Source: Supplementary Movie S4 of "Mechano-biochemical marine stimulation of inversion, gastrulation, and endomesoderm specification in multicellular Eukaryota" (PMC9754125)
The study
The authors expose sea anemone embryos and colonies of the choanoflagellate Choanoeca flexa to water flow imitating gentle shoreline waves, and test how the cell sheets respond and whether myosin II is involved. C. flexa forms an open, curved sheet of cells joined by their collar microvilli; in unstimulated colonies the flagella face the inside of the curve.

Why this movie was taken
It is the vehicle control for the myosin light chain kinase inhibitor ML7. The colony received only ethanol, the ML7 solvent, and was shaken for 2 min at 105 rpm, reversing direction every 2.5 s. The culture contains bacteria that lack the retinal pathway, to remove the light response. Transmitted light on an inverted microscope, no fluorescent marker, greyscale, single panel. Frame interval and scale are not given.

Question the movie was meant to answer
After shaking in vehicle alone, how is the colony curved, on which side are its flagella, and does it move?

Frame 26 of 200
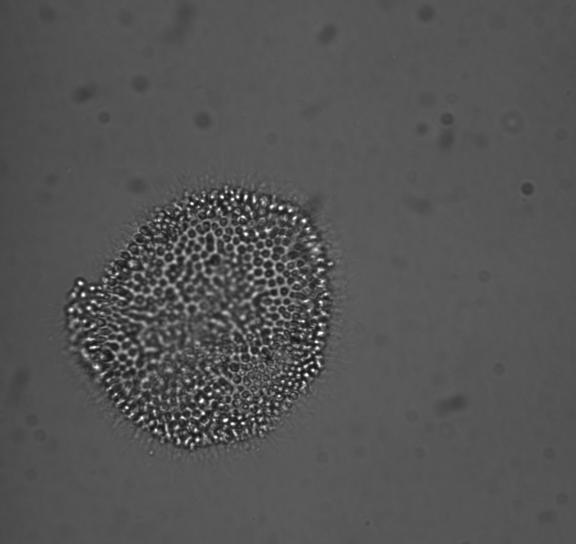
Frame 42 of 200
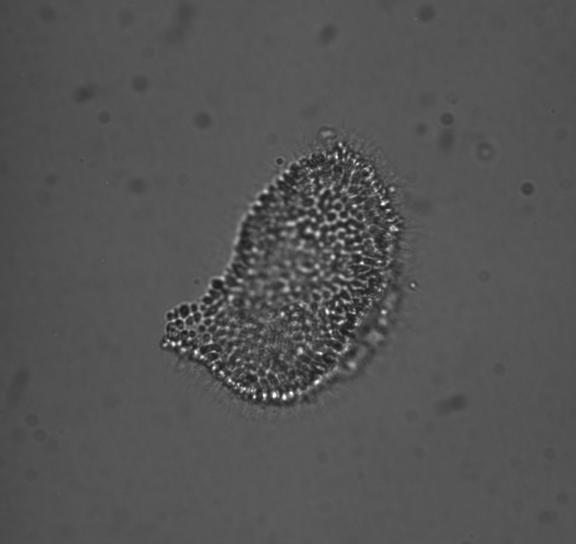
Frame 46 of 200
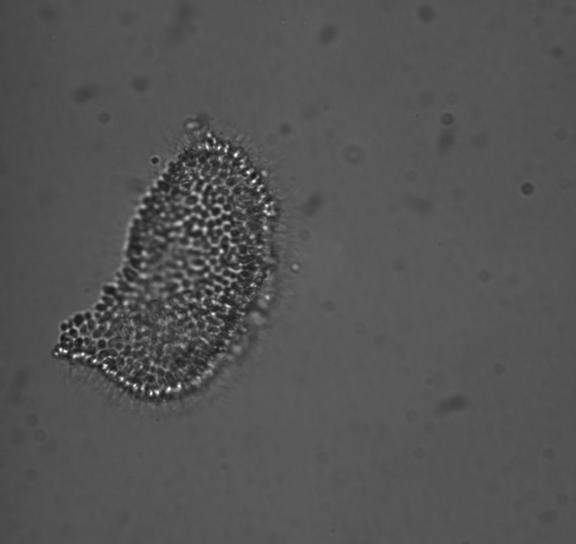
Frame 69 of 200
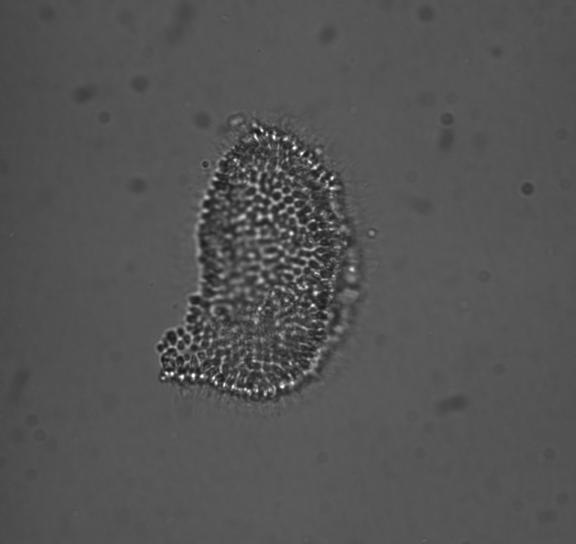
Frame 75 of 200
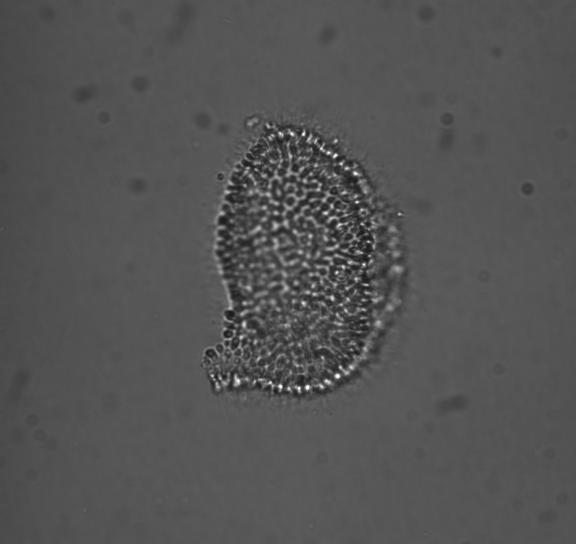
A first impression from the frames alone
The flap seems to flare outward with different curvature from the cup wall and keeps this form for over one turn. Seen: at frames 177 to 200, flap cells lie end-on as a rounded mosaic projecting beyond the rim, while neighbouring rim cells are dark and side-on. A similar end-on group projects at frames 40 to 69. The flap persists through the whole movie. Inference: end-on cells outside a side-on rim mean that the local sheet faces a different way, as in an everted or flattened edge. It might be a region that contracted less and inverted incompletely, a growing edge or a torn corner. If less contracted, it would show that inversion need not be all-or-none across one sheet.

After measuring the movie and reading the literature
Lasting lip on a turning choanoflagellate cell sheet
In one swimming, inside-out choanoflagellate sheet a small lip of cells stays on the rim for just over one turn and is probably bent slightly outward in part of the movie, but nothing measured shows that it is a patch that failed to invert rather than an uneven free edge.

The decisive tests are missing. The movie has no focal stack, no label, no view of the colony before shaking and no inversion in progress. Three-dimensional curvature, apical area and myosin are therefore untested, and everything below concerns one lobe on one colony.

Choanoeca flexa forms an open sheet that can flip so that its flagella face outward. The first reader saw a lobe on the rim of such a flipped colony and proposed that it was curved the other way, perhaps because it contracted less.

The lobe is real. It was found in 26 of 26 sampled frames and travels with the colony through 406 degrees. Jumps in colony position look like stage moves.

Its different curvature is uncertain. On its flagellated side the outline is concave by at least 3 px in 15 of 16 frames between 40 and 143, but in 0 of 3 before and 0 of 7 after. It stands out from the rest of the outline in 6 of 26 frames, 97 to 143, and in none of the ten measured at 40-69 and 182-200, where the finding was made. The depth is mostly half a cell spacing or less. The late negative is itself weak, because the control notch was also missed there. The end-on lobe beside a dark rim follows a refocus at about frame 166-168, and wall cells look end-on elsewhere. A slight outward bend in mid-movie is likely; a lasting reversal is not shown.

Less contraction finds no support here. Cell bodies in the lobe are as closely spaced as in the wall (9.3-10.4 against 9.2-10.7 px). Flagella lie on the same outer side, clearest in 3 of 12 zoomed frames, but this would hold in either case. Against my reading, a flat end-on patch on a second colony in Video2 is more widely spaced than its wall, 10.8 against 9.5 px, in different frames and focus.

Irregular outlines occur in 4 of 4 other movies, including unstimulated and inhibitor-treated colonies, though the control in Figure 5A is round.

The source paper appears to print this colony in Figure 5C without remark on the lobe. It scores colonies as inverted or not, and mentions mixed sheets and partly inverted fixed fragments. The nearest opened paper, PMC7616088, models a transient ring of inflection points during inversion. Only the persistence of one rim lobe is left as new.

I conclude that it is most likely an uneven free edge (70%). A separately curved domain remains possible (12%).

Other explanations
1. A rim domain with its own stable curvature, for example one that contracted less or inverted incompletely (about 12%). For: outward bend in 15 of 16 frames at 40-143; flat end-on patch on a curved flagella-out sheet in Video2, 1 of 1 such colony, with wider spacing there (10.8 vs 9.5 px, different frames and focus). Against: 0 of 7 frames at 159-200 (weak, see details); no wider spacing in this lobe. Same-side flagella do not decide: polarity would be kept either way. Spacing is a poor proxy for contraction: ML7 colony 8.5 px, control 11.7 px, one colony each, magnification unchecked.
2. Projection and focus only, no bend at all (about 13%). For: the signal fades at 159-200 and the rim contrast changes on refocusing; only 6 of 26 frames stand out from the outline. Against: those 6 are consecutive samples (97-143) and hold at both thresholds.
3. A separate clump stuck to the colony (about 5%). Against: cell rows look unbroken from wall to lobe at 126 and 165.
Causes of an uneven edge, not ranked because none was tested: tear during shaking (sharp notch; but the unstimulated Video1 colony has a notch too), growth, aggregation, or passive relaxation of a free edge.

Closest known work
Nearest: PMC7616088, Fung et al. 2023 (opened in passages). It models C. flexa inversion as a bistable raft whose intermediate shapes have a ring of inflection points, said to resemble experiments. Same: mixed curvature within one sheet. Differs: transient and ring-shaped, not a lasting lobe on the rim. Left as new: only that one rim lobe, perhaps slightly bent, lasted 1.13 turns in one colony.
PMC9754125 (opened, source): prints what appears to be this colony and mentions mixed sheets and partly inverted fixed patches; does not treat the lobe.
PMC13366479 (opened in passages): cites aggregation of C. flexa cells after salinity changes; a link to irregular sheets is my inference.
Brunet et al. 2019 (Science): not opened, not found in the search; whether it shows partial inversion was not checked.

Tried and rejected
Automatic lobe detection by morphological opening followed debris and flagella; replaced by hand-placed positions. Point-by-point outline curvature gave many false inflections; replaced by arc depth with the notch as positive control and other arcs as comparison. First spacing run failed on wrong boxes, redone. Spacing between movies as a contraction measure rejected: magnification unchecked, focus differs, and ML7 is tighter than control. A check returned nothing.

